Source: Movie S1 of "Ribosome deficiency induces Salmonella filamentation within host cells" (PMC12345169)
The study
The authors work with Salmonella enterica Typhimurium (parent strain 14028s) carrying a K42N mutation in the ribosomal protein uS12, called rpsL*. They study how altered ribosome function affects bacterial shape, division and survival in macrophages and in an acidic, low-phosphate, low-magnesium medium (LPM, pH 4.5) that mimics the vacuole in which the bacteria live.

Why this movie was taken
To follow individual rpsL* cells after the acid stress is removed. Cells were grown in LPM, pH 4.5, for 16 hours, concentrated, and placed on a 1.5% agarose pad made with LB, a rich medium of neutral pH. The starting population contains both short rods and long filaments. Single panel, phase contrast, 60x objective, no fluorescent marker; bacteria look dark on a grey background. The methods give one image every 20 min; the file has 20 frames. No clock or scale bar is visible in the frames supplied.

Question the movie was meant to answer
What happens to rpsL* cells of different lengths once they are moved from acid to neutral rich medium?

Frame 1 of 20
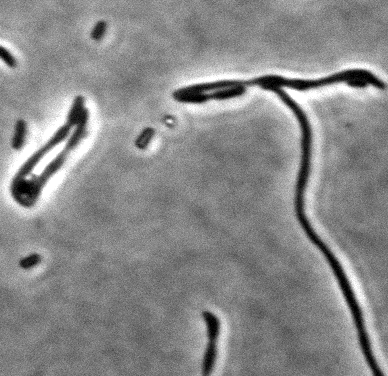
These Salmonella are rods that normally elongate by inserting peptidoglycan along their sides, then divide when an FtsZ ring at mid-cell directs septum synthesis. Translation supplies both processes, and the K42N change in uS12, a protein of the ribosome's decoding centre, alters that supply. After 16 hours in acidic, magnesium- and phosphate-poor medium, the population is split. Several cells are short, separate rods, while others have kept elongating without completing division: one smooth filament runs beyond the field, many rod lengths long, with no obvious constriction along its exposed length. Its even, phase-dark body suggests that it has kept its dense cytoplasm and is not a lysed ghost, though darkness alone does not prove viability. The filament appears to branch near its upper end, but this is more probably overlapping or folded cells, as is the elongated loop nearby. Another cell, whose far end lies outside the field, narrows partway along, either a developing septum or two cells end to end.

Neutral, rich LB now tests whether the division block is reversible. Filaments might resume septation and release rods, keep elongating, or die; short rods might regrow, filament or stay dormant. One frame cannot yet show growth, nor whether septation failed through missing division proteins, their inactivity in acid, or unsegregated chromosomes.

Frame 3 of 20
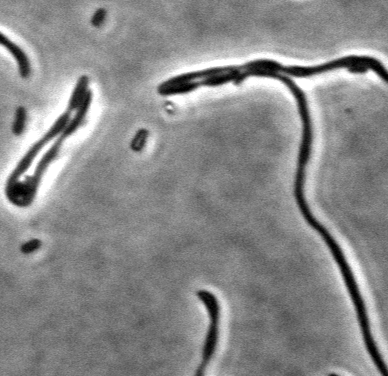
The elongated cells have begun regrowing in LB, while the short rods have not, so the two classes are diverging in about 40 minutes. The looped cell spans roughly 15–20% more length, the bundle's free end has pushed outward, and another filament has advanced into the field. Extension is greater in the second 20 minutes, consistent with a lag: neutral pH and fresh magnesium, phosphate and amino acids probably let ribosomes rebuild protein supply and side-wall synthesis restart. In other work, well-fed Salmonella doubles in about 20–30 minutes, so recovery is still partial.

Division has not visibly caught up. No filament separates into rods, so elongation is resuming before septation is completed. The narrowed cell pushes further into the field but keeps its narrowing without a clear split, so that site is either a slow septum or not an active one. The short rods keep their lengths, and may be dormant, slower to recover or dead; phase contrast cannot distinguish these.

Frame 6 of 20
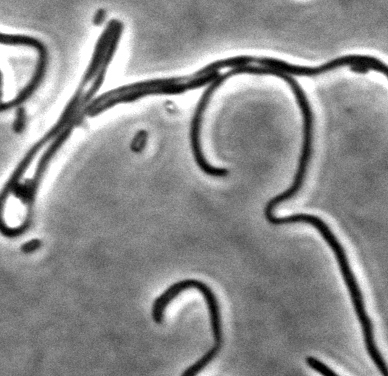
The filaments are now growing fast, and recovery is speeding up: the looped cell spans about 10%, 17% and then 27% more over three successive 20-minute steps. That exceeds the acceleration expected from greater length alone, so protein and wall synthesis per unit of cell are probably still rising as LB reverses the acid and nutrient stress.

The long filament buckles into a sharp bend well away from its pole, which fits wall insertion along its sides while friction with the agar and neighbours holds it. A curved end also slides out of the bundle, supporting overlapping filaments rather than a branch.

Septation remains behind: I see no filament split into rods, and the lower filament's narrowing has evened out as its end extends into a hook, so it was probably not an active septum. The short rods still do not lengthen after about 100 minutes, making a brief lag less likely, but dormancy and death remain indistinguishable.

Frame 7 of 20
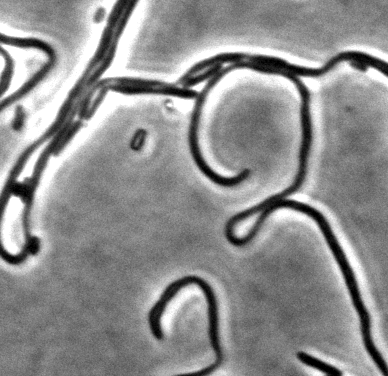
The filaments keep elongating, and one may now be finishing division, the first hint that the septation block is reversible. The bundle beside the looped filament, which looked continuous 20 minutes ago, is interrupted: two blunt ends lie offset and slide past each other, and more ends show where the bundles meet. This is what daughters would do if a septum had split and both kept growing under compression. Restored protein supply and neutral pH could let FtsZ rings and septal synthesis catch up, but ends already hidden in the overlapping bundle could also have slid apart, so division is only probable.

Elsewhere, the long filament's bend has folded into a loop that crosses itself, showing wall insertion outpacing its ability to push straight. That filament shows no clear break.

The isolated short rod remains the same length after about two hours, its pale centre and dark outline suggesting less dense cytoplasm, although focus can produce this. Another rod now touches an expanding filament loop, without evident growth.

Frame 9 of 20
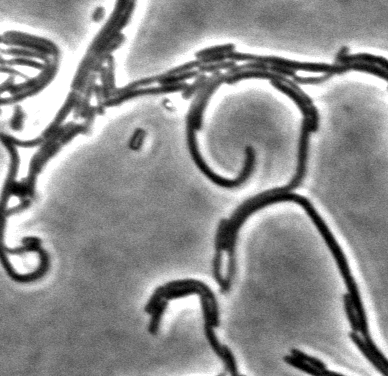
The filaments are now dividing, so the septation block is reversible; the split I called only probable at about two hours now looks like the start of a general recovery. The hooked filament, smooth 40 minutes ago, first separates near its tip and along its far limb, and its daughters then overlap side by side. The long filament and the ring also gain offset blunt ends at several points. The new ends stay phase-dark and slide past each other, which fits septation followed by continued side-wall growth better than snapping or lysis.

Separations are staggered, and some pieces remain many rod lengths long, such as the curled end of the ring. Several division sites per filament suggest segregated chromosomes with usable gaps between them. In other work, E. coli filaments place division sites by Min oscillation and nucleoid occlusion; Salmonella probably does likewise once translation and neutral pH restore septal synthesis.

The isolated short rods remain unchanged after about 160 minutes.

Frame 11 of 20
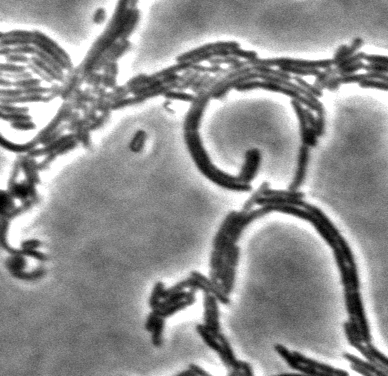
The filaments are turning into multicellular ribbons as division spreads into segments that had lagged. The ring's curled end, still unbroken at 160 minutes, shows an offset blunt end by 180 and paired cells by 200. The arch below it separates at its crest, then becomes several parallel ranks. This staggering suggests that each stretch commits to septation locally, probably when FtsZ, septal enzymes and a DNA-free gap coincide, rather than on one shared signal.

One stretch fails instead. The tight fold at the looped filament's lower end stops changing between 160 and 180 minutes while its neighbours grow. By 200 minutes it has opened, carries a rounded swelling about twice a filament's width, and its outer arc is paler. Swelling with lost density fits a wall defect and the start of lysis better than septation, though no membrane marker confirms it.

The ring keeps much the same diameter while its wall gains ranks. Newly freed poles let daughters slide alongside one another, relieving the compression that made undivided filaments buckle. Daughters still vary in length, so normal rod size is not yet restored.

The isolated short rods have not lengthened after about 200 minutes.

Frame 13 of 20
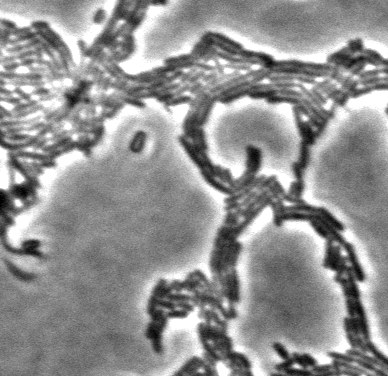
Division is catching up with elongation, and filament progeny are returning toward rod size. The last smooth stretches are breaking up: the ring's outer limb gains stepped ends by 220 minutes and side-by-side cells by 240, and the dark strand entering the large colony also resolves into shorter cells. The arch's crest gives way to a patch of short parallel rods beside a gap, and the hooked cluster fans into similar ranks. Septation probably now outpaces new length, cutting long daughters down as FtsZ rings use the remaining gaps between chromosomes.

Continued growth packs these rods into sheets, closing the large colony's internal gap and pushing a ribbon edge into an angular bulge. A dark patch within the colony may be cells tilting or stacking under pressure.

Recovery is not universal. At the looped filament's failed lower end, the rounded swelling is gone by 220 minutes and only a thin arc remains, which fades further by 240. Loss of contrast after swelling points to lysis and a probable cell-wall ghost, although that arc could also have lifted out of focus. The isolated short rods remain unchanged after about four hours, so death or deep dormancy is increasingly likely.

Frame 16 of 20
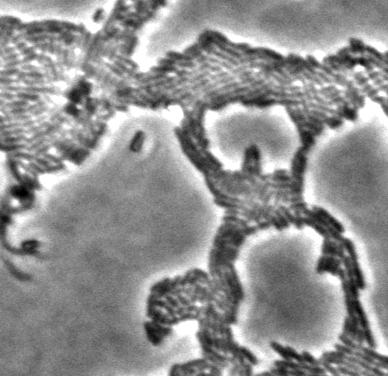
The filament progeny now grow as a joined sheet of roughly rod-sized cells, so division has largely caught up with elongation. Between 240 and 260 minutes, daughters below the ring extend across the gap to the arch, and by 300 minutes they fill it completely. The upper ribbon's long parallel strands become short, tightly packed rods with a scalloped edge, while somewhat longer cells persist along the right limb.

Covered area grows less than expected if every cell doubled every 20–30 minutes, as well-fed Salmonella does in other work. Some progeny leave the field and some probably stack: the colony's dark patch becomes several compact spots, which could be upended or overlapping cells, and the new junction looks hazy. Crowding or local nutrient or oxygen depletion may also be slowing growth.

The isolated short rods remain unchanged after about five hours. The pale arc from the collapsed loop neither grows nor regains density, which supports a ghost over a dormant daughter. The thin hook beside it, a remnant of the same loop, also stays still; the small dark body at its tip is probably the short rod that the loop swept up at about two hours, still without evident growth.

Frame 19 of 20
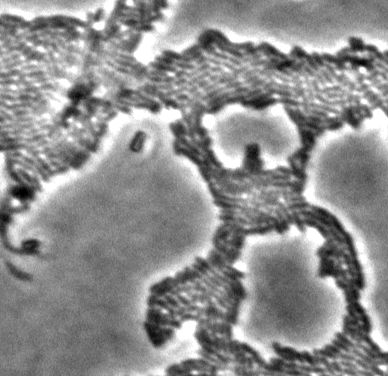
The filament progeny are still dividing, but their spread has slowed sharply. Over this hour, two or three doublings at the rich-medium rate known from other work would have enlarged the sheet several-fold, yet most edges advance by about a cell width or less and the upper gap stays open. Local nutrient or oxygen depletion and crowding are probable causes. Stacking may hide some growth, since the large colony's dark spots spread, but its extent is unclear.

Where growth continues, it fills recesses: the lower cluster broadens into the neighbouring limb, closing the notch between them. On the right limb, strands separate into shorter rods, although smooth, longer cells persist along its upper curve. Septation without comparable expansion resembles the reductive division of bacteria approaching stationary phase, but this is a guess.

The isolated short rods, pale curved piece and hook remain unchanged after six hours. Recovery in this field has therefore come from filaments, though few short rods were present and their viability was not tested.

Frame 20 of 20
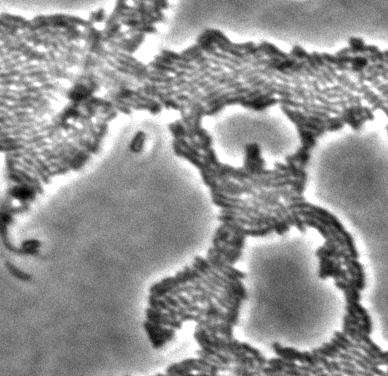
The filament progeny have almost stopped expanding by about 380 minutes. The sheet's outline and both gaps barely change, and even rods facing open agar, such as those projecting into the upper gap, do not visibly lengthen. Because these cells have room to extend, crowding alone, which I offered earlier, explains the slowdown poorly. Local nutrient or oxygen depletion and entry into stationary phase fit better, though neither is measured here.

Small rearrangements continue. At the upper ribbon's edge, an elongated dark strand becomes a compact dark spot, probably a rod tipping upright or overlapping a neighbour. The right limb's smooth outer curve gains a slight step, perhaps a late separation of a longer cell.

The isolated short rods, pale curved piece and hook remain unchanged. Thus the acid-induced division block was reversible in many rpsL* filaments, which regrew first and then divided into rods. The few visible short rods never regrew, but one field cannot establish that length determines recovery.

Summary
Salmonella rods elongate by adding side-wall peptidoglycan and divide through FtsZ-directed septa; ribosomes supply both processes. After 16 hours in acidic, low-magnesium, low-phosphate medium, this rpsL* population contains short rods and filaments many rod lengths long. On neutral LB, the filaments regrow first: they lengthen within about 40 minutes, accelerate to 100 minutes, and buckle into loops without visible division. A probable split appears at 120 minutes, and clear separations at several sites per filament by 160. By 200 minutes, daughters slide alongside one another as ribbons; by 240–300, division has largely caught up, and roughly rod-sized cells form joined sheets. Expansion slows sharply after 300 minutes and nearly stops by 380. Resumed protein supply probably restores elongation before septation, but neither translation nor FtsZ was imaged. The few short rods that can be followed never visibly lengthen, and one filament stretch stops growing, swells and pales at 180–220 minutes, probably by lysis.

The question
Filamentous rpsL* cells recover: they elongate, then divide at many sites into roughly rod-sized progeny, so their division block is reversible. Frames 1–6 show growth without division, frames 7–9 its onset, frames 11–16 conversion to rods, and frame 20 the packed sheets. The short rods do not recover visibly; the isolated ones look alike in frames 1 and 20, while others become touched or overrun by filament progeny and are harder to follow. The movie answers the question clearly for filaments but only partly for short cells: only about four are visible, in one field, without a viability marker or parent-strain comparison.

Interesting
1. Filaments elongate for about 100 minutes before visible division. In other work, S. Typhimurium's septal synthase PBP3SAL acts only in acid, and division at neutral pH needs PBP3, the FtsI protein (PMC5736910). Filaments may therefore have to build PBP3 or FtsZ, or segregate chromosomes, before septation. The delay is fairly certain, its cause unknown. Labelled FtsZ and PBP3 and a DNA marker would separate these.

2. One filament's descendants may have unequal fates. The looped filament's upper part feeds a growing colony, while its tightly folded lower end stops at 160–180 minutes, swells by 200 and is a pale remnant by 220. A wall defect at the fold, opened as growth resumed, could explain this. I am confident of the arrest and loss of density, moderately of lysis, less of shared ancestry or cause. Faster imaging with DNA and membrane-integrity dyes would test it.

3. Expansion nearly stops by 380 minutes even beside open agar, suggesting nutrient or oxygen depletion, or a lasting ribosomal limit, rather than crowding alone. The slowdown is clear, though stacking hides some growth; the cause is a guess. Lower seeding density, fresh perfused LB and the parent strain would distinguish these.

